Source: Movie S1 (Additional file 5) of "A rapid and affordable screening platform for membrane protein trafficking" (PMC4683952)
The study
The authors build a screening assay for membrane receptor trafficking. Receptors carry a genetically encoded tag, MarsCy1, which binds a near-infrared dye (fluorogen) called SCi1. The dye is only weakly fluorescent when unbound and becomes much brighter when bound to the tag.

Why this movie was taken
It is part of testing the tag and dye in living cells. HEK cells transiently express the human vasopressin-2 receptor (V2R) with MarsCy1 at its N-terminus; expression can differ from cell to cell. No receptor agonist is given (unstimulated). SCi1 was added to the culture medium and not washed out; filming began about 3.5 min after it was added. Single panel, live confocal imaging; magenta is SCi1 fluorescence. Images were taken every 30 s for about 15 min; the printed clock (lower right) runs from 0:00 to about 14:22. Scale bar 20 µm; the box and grid are display overlays.

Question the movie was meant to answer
Where in the cells is the SCi1 signal, and does its location change over time without stimulation?

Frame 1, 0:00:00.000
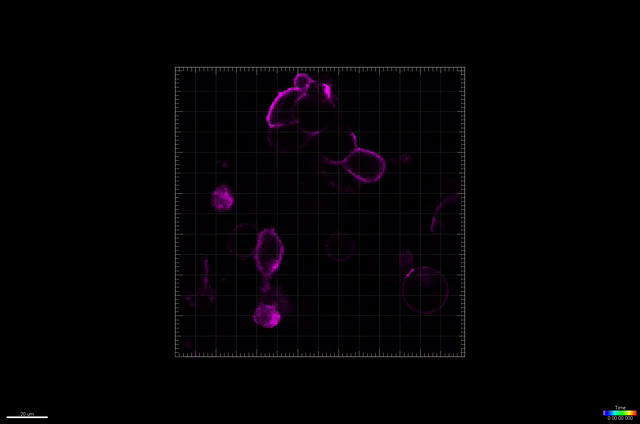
These HEK cells are making the vasopressin-2 receptor, a seven-helix, Gs-coupled receptor that in kidney collecting duct raises cAMP to promote water reabsorption. Its N-terminus faces the lumen of the ER and Golgi during synthesis and the outside once the receptor reaches the plasma membrane, so the MarsCy1 tag at the surface is directly exposed to SCi1 in the medium. Binding brightens the dye, so tagged receptors stand out without a wash. In other work, agonist drives V2R into endosomes through arrestin and clathrin. Here no agonist is given, so the movie tests whether labelled receptor stays put or is internalised constitutively.

About 3.5 minutes after dye addition, surface receptor is already labelled: several cells show a continuous bright rim around a dark interior, with strong signal also where neighbours touch. Other cells have only faint rims, probably because transient transfection gave them little receptor. One elongated cell has a brighter patch just inside one end, which could be early internalised receptor or obliquely cut membrane. Two small, mottled, filled profiles are probably cell tops or bottoms grazed by the confocal section, though dye-filled unhealthy cells or intracellular receptor remain possible. One frame cannot separate these.

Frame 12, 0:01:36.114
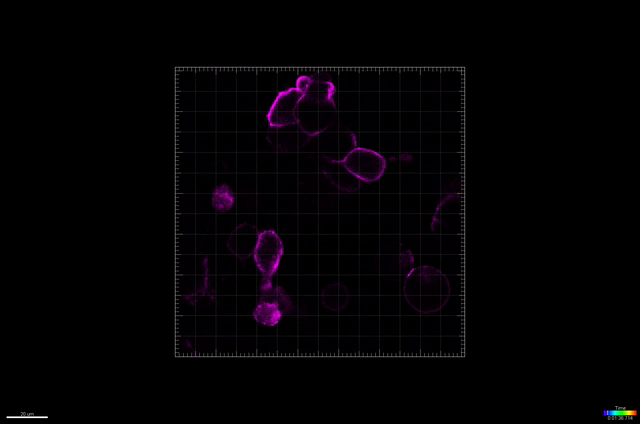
Labelled V2R remains mainly at the plasma membrane, with no clear build-up of internal spots over these 1.5 minutes. That fits receptor resting at the surface without agonist, although slow constitutive uptake would need longer to show. The strongly labelled cells keep continuous rims and dark interiors. In the elongated cell, the inner patch has narrowed into a bright stretch along the edge, which favours obliquely cut or folded membrane over an early endosome.

The membrane itself is moving. In the uppermost cluster, the patch on one cell now resolves into a small rounded lobe with a labelled edge, opposite the lobe already present. These are probably blebs, where pressure pushes membrane away from the actin cortex and carries receptor with it, though a small focal shift could also expose them.

One faintly labelled round cell travels about 24 µm, too fast for HEK crawling, so it is probably loose and drifting in the medium.

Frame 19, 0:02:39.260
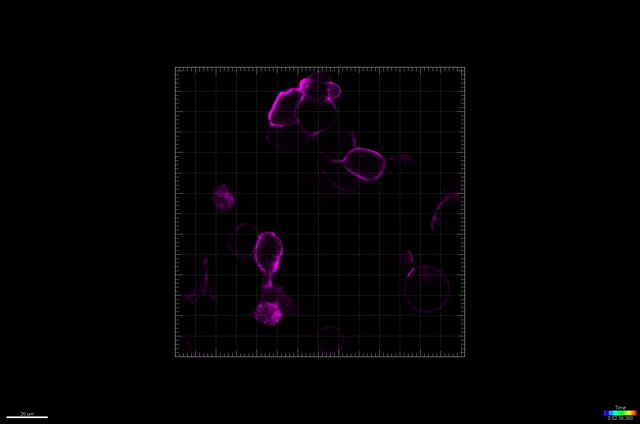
V2R stays at the plasma membrane through this minute while the membrane itself remodels, most clearly in the blebbing cells of the uppermost cluster. There the two lobes do opposite things. One swells outward into a rounded lobe with a thin, weaker rim, appearing between successive acquisitions and then holding its size. The other loses its open ring and shrinks into a compact bright patch. This supports blebbing over a focal shift, which would be less likely to move neighbouring lobes in opposite directions. Probably pressure inflates membrane detached from the cortex, spreading receptor thinly, while actomyosin rebuilt beneath the older bleb pulls it back and crowds receptor in folded membrane. That patch is therefore weak evidence for endocytosis.

Other strongly labelled cells keep their rims and dark interiors, with no clear vesicle build-up. The loose cell moves another 20 µm or so at a steady pace while staying round, as expected of passive drift.

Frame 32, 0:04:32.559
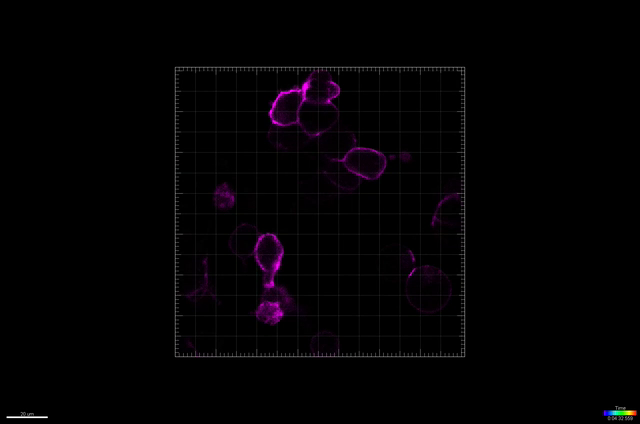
V2R still sits at the plasma membrane about 8 minutes after dye addition, with no visible build-up of vesicles. Rims do not brighten over these two minutes although SCi1 remains in the medium, so accessible surface receptor is probably near fully labelled, though bleaching could hide slow further binding. Dimming is uneven: the rim of the large round cell loses nearly a fifth, the oval cell about a tenth and the elongated cell almost nothing, so focus or shape must add to any bleaching. The strongly labelled cell in the uppermost cluster gains a weak haze inside, graded away from its thick rim. A wall tilting into the section explains that better than separate endosomes, but uptake is not excluded.

In the same cluster, the recently expanded bleb changes from a thin, nearly closed ring to an uneven lobe with a brighter edge, more open to the cell body. Actomyosin has probably begun to rebuild under it, crumpling its membrane and concentrating receptor, though a changed optical section could contribute. The angular neighbouring cell becomes rounder, as shifting cortical tension could cause.

The loose cell slows sharply, moving only about 4 µm; it may have settled or snagged, which still fits passive transport.

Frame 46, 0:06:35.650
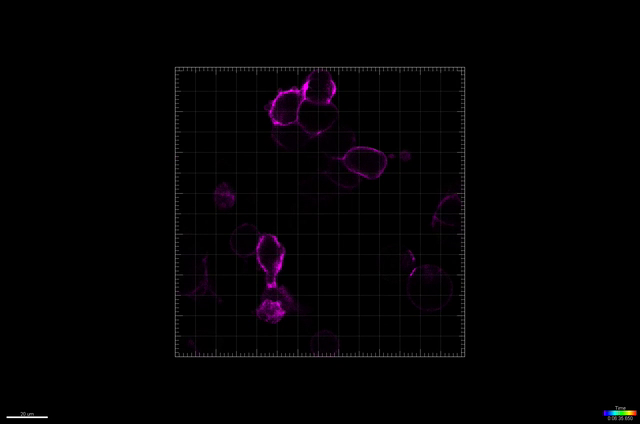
The blebbing cell in the uppermost cluster is drawing its lobe back in, as the earlier brighter edge suggested, but has not finished. Over about two minutes the lobe's edge retreats by 1.5 µm and thickens into a bright stretch, while the lobe still stands about 3 µm proud of its narrowed base. This slow retraction after abrupt expansion fits actomyosin reassembling beneath the bleb, with receptor crowded in the recovered membrane. Its strongly labelled neighbour now carries several small bumps on its outer edge, probably new, smaller blebs.

V2R otherwise remains at the surface about 10 minutes after dye addition, with largely dark interiors and no clear vesicle build-up. The lower mottled cell starts to resolve into folds and edges, and a thin contact between two cells at the edge of the field becomes clearer while most rims dim. A gradual focal shift probably explains both, which favours a grazed cell surface over an internal receptor pool in the lower cell. The upper mottled profile dims markedly without opening into a rim, so whether it is a cap leaving the section, a fragment or an unhealthy cell stays open.

The loose cell has moved only 1–2 µm, so it has probably settled.

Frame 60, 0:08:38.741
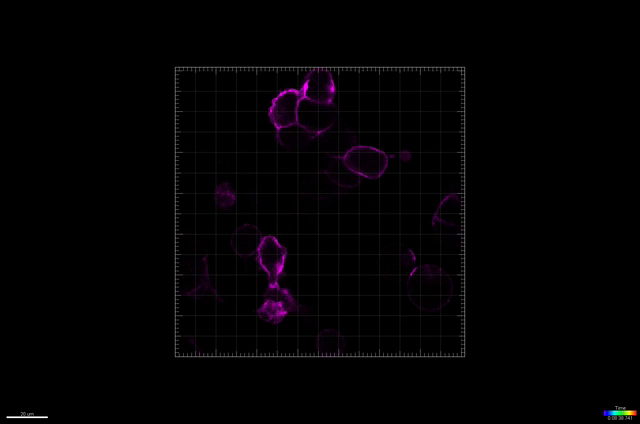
V2R remains at the plasma membrane about 12 minutes after dye addition. Strongly labelled cells show no growing population of spots, so constitutive uptake, if it occurs, is too slow or too dim to see here.

The membrane keeps remodelling. In the uppermost cluster, the large bleb finishes retracting: the remaining bulge flattens over the first minute and the cell's outline becomes a smooth oval, with thick, bright stretches left on its sides where recovered membrane is probably still folded. Retraction has taken about three minutes, somewhat longer than the 1–2 minutes described for other blebbing cells (PMC4632591). On the strongly labelled neighbour, the small bumps lose their separate outlines and draw into a scalloped, beaded rim. Probably these small blebs are retracting as actomyosin rebuilds beneath them, leaving receptor in wrinkled membrane.

In the elongated cell, the patch near its narrow end thickens inward again but stays continuous with the rim. Folding or an oblique cut still explains this best, though receptor just beneath the membrane cannot be excluded. The lower mottled cell shows more edges and folds, and a curved rim comes into view beside it; a slight focal change may contribute.

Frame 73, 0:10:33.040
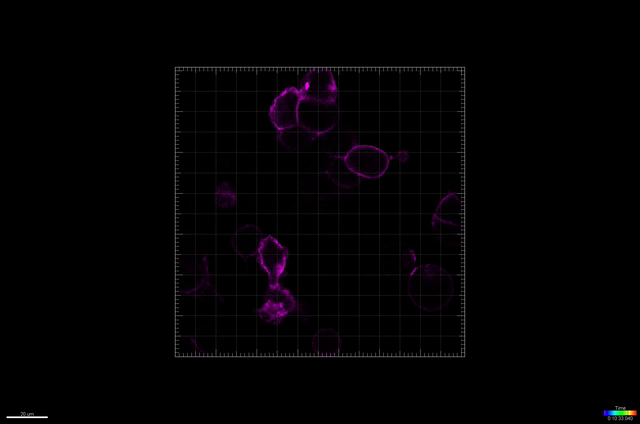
V2R is still held mainly at the plasma membrane about 14 minutes after dye addition. Strongly labelled cells keep dark interiors, with no growing population of spots, so any constitutive uptake remains below what this movie can resolve.

The cell that earlier withdrew its large lobe continues to remodel. The bright stretch on one side draws into a compact patch, while its boundary with the neighbour below broadens from a thin line into a diffuse band. Probably the recovered membrane is still folding and smoothing as the cortex relaxes, and the contact has tilted so that the optical section cuts it obliquely. One compact patch next to the rim is not convincing evidence of endocytosis.

The oval cell shows a smoother, more even rim. The small body beside it, about 5 µm across, changes from a filled disc to a ring, as expected if the focus moved from its cap toward its middle. Its receptor is therefore probably on its membrane, and it may be a bleb or a shed cell fragment.

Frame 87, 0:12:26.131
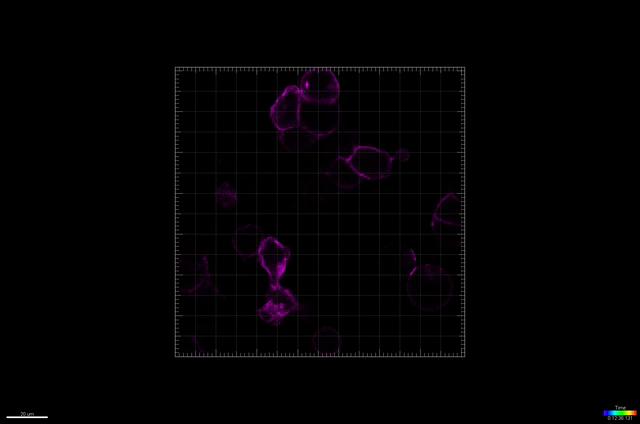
V2R remains mainly at the plasma membrane about 16 minutes after dye addition, while changes in cell shape continue to move the labelled surface.

The oval cell keeps its smooth outline for most of the interval, then becomes angular within about half a minute, near 12:01. Its corners lie where the outlines of faint neighbours meet it and beside the small attached body. The area inside its rim falls only slightly, so this looks more like reshaping than collapse. Probably its cortical tension changed while these attachments held, though a section nearer its adherent base could look similar. The small body turns from a ring toward a fainter disc at about the same time, so a local change in height is plausible.

The cell that withdrew its large lobe rounds out earlier, as if the recovered membrane is smoothing. Its compact patch dims and now sits slightly inside the rim, but mainly because the rim has advanced about 1 µm outward past it while the patch hardly moved. That fits a fold left behind as the membrane spreads better than a vesicle carried inward, although one section cannot show whether the patch still opens to the surface. With no accompanying population of spots, it does not show general constitutive uptake.

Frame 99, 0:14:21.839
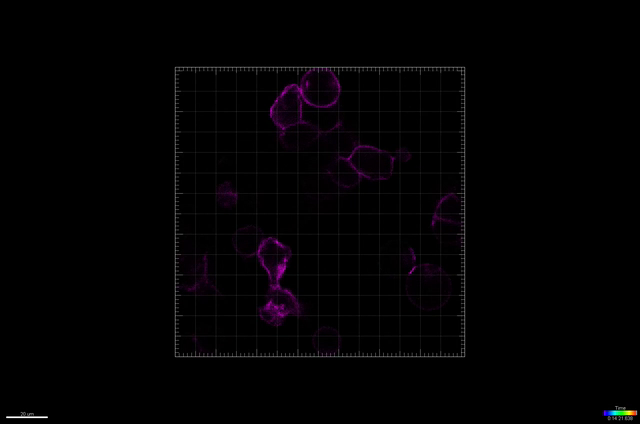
V2R ends the movie, about 18 minutes after dye addition, still mainly at the plasma membrane. Rims remain labelled and interiors largely dark, so unstimulated cells show no general redistribution into vesicles. Slow uptake, or receptor too dim to detect inside, cannot be excluded.

The cell that withdrew its large lobe finishes rounding up abruptly. Its lower contact stays a diffuse band for the first minute, then becomes a thin, bright rim in two steps, near 13:38 and 14:04, bulging 1–2 µm into the neighbour below. This supports the earlier reading of an obliquely cut contact that has now turned upright. Probably cortical tension has evened out and smoothed the recovered membrane, or the cell has loosened from its neighbour. Its compact patch loses nearly half its brightness but persists just inside the rim, so it is not a growing endosome; a fold remains likely and a stationary compartment possible.

The weakly labelled cell below loses its rounded side outline at the same time, and its lower edge flattens toward a small tip. It may be deforming as its neighbour rounds, or tilting out of the section. The elongated cell keeps its inner patch, and the oval cell stays angular.

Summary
V2R reaches the HEK plasma membrane with its N-terminal MarsCy1 tag facing the medium, where SCi1 binds it and brightens, so accessible surface receptor can be seen without a wash. At 0:00, about 3.5 minutes after dye addition, expressing cells already have labelled rims and dark interiors. Faint neighbours probably make less receptor.

This pattern lasts to 14:21, about 18 minutes after dye addition, while most rims dim. The membrane meanwhile changes shape. In the uppermost cluster, a lobe swells abruptly at about 2:03, to some 5 µm beyond the earlier edge. It begins to retract after about 4:30, is partly withdrawn at 6:35 and flat by about 7:40, leaving bright, probably crowded membrane; the cell rounds up in abrupt steps after 13:38. This fits a bleb that pressure inflates and rebuilt actomyosin retracts, though the movie shows neither force nor actin. Small bumps on the neighbouring cell at 6:35 become a scalloped rim. The oval cell turns from smooth to angular near 12:01. One weakly labelled round cell drifts early, then settles.

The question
SCi1 signal lies mainly at the plasma membrane, including cell contacts, and shows no general shift inward without agonist. The clear rims and largely dark interiors at 0:00, 2:38, 6:35, 10:33 and 14:21 show this. Signal moves locally as membrane blebs, folds and rounds up, and it weakens in many cells.

The movie answers clearly for the main location and partly for constitutive trafficking. Slow uptake, rapid recycling or dim vesicles could escape a single section over 14 minutes, and receptor already inside would stay dark if SCi1 enters cells poorly. The elongated cell's inner patch, the retracted bleb's compact patch, a weak haze in its strongly labelled neighbour and the lower mottled cell's bright spots remain ambiguous. With no untransfected or agonist-treated cells here, specificity and the capacity to internalise are untested.

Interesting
First, one cell inflates a large lobe within one acquisition and withdraws it over about three minutes. This could be cortical detachment and repair, perhaps stress-related; I am fairly confident of blebbing but not of its cause. Imaging an actin reporter and a general membrane dye, with and without blebbistatin, would test this.

Second, the elongated cell's patch thickens near its narrow end, and the lower mottled cell resolves into edges and bright spots by 14:21. The patch in the retracted bleb stays nearly still while the rim advances past it. Folded membrane is likely in each, but endocytosis in particular cells is possible; confidence is low. Z-stacks, an endosome marker and a membrane-impermeant quencher of surface signal would separate these.

Third, dimming is uneven although dye remains in the medium. The oval and large round cells lose about half their rim signal, the elongated cell about a sixth and the upper mottled profile about four-fifths, while a contact at the edge of the field brightens. Bleaching alone should not do this; bleaching plus a slow focal shift and changing cell shape is my leading guess, with moderate confidence, and dye loss or receptor removal could contribute. Z-stacks, varied laser exposure, an unexposed field at the end and fresh SCi1 would distinguish them.

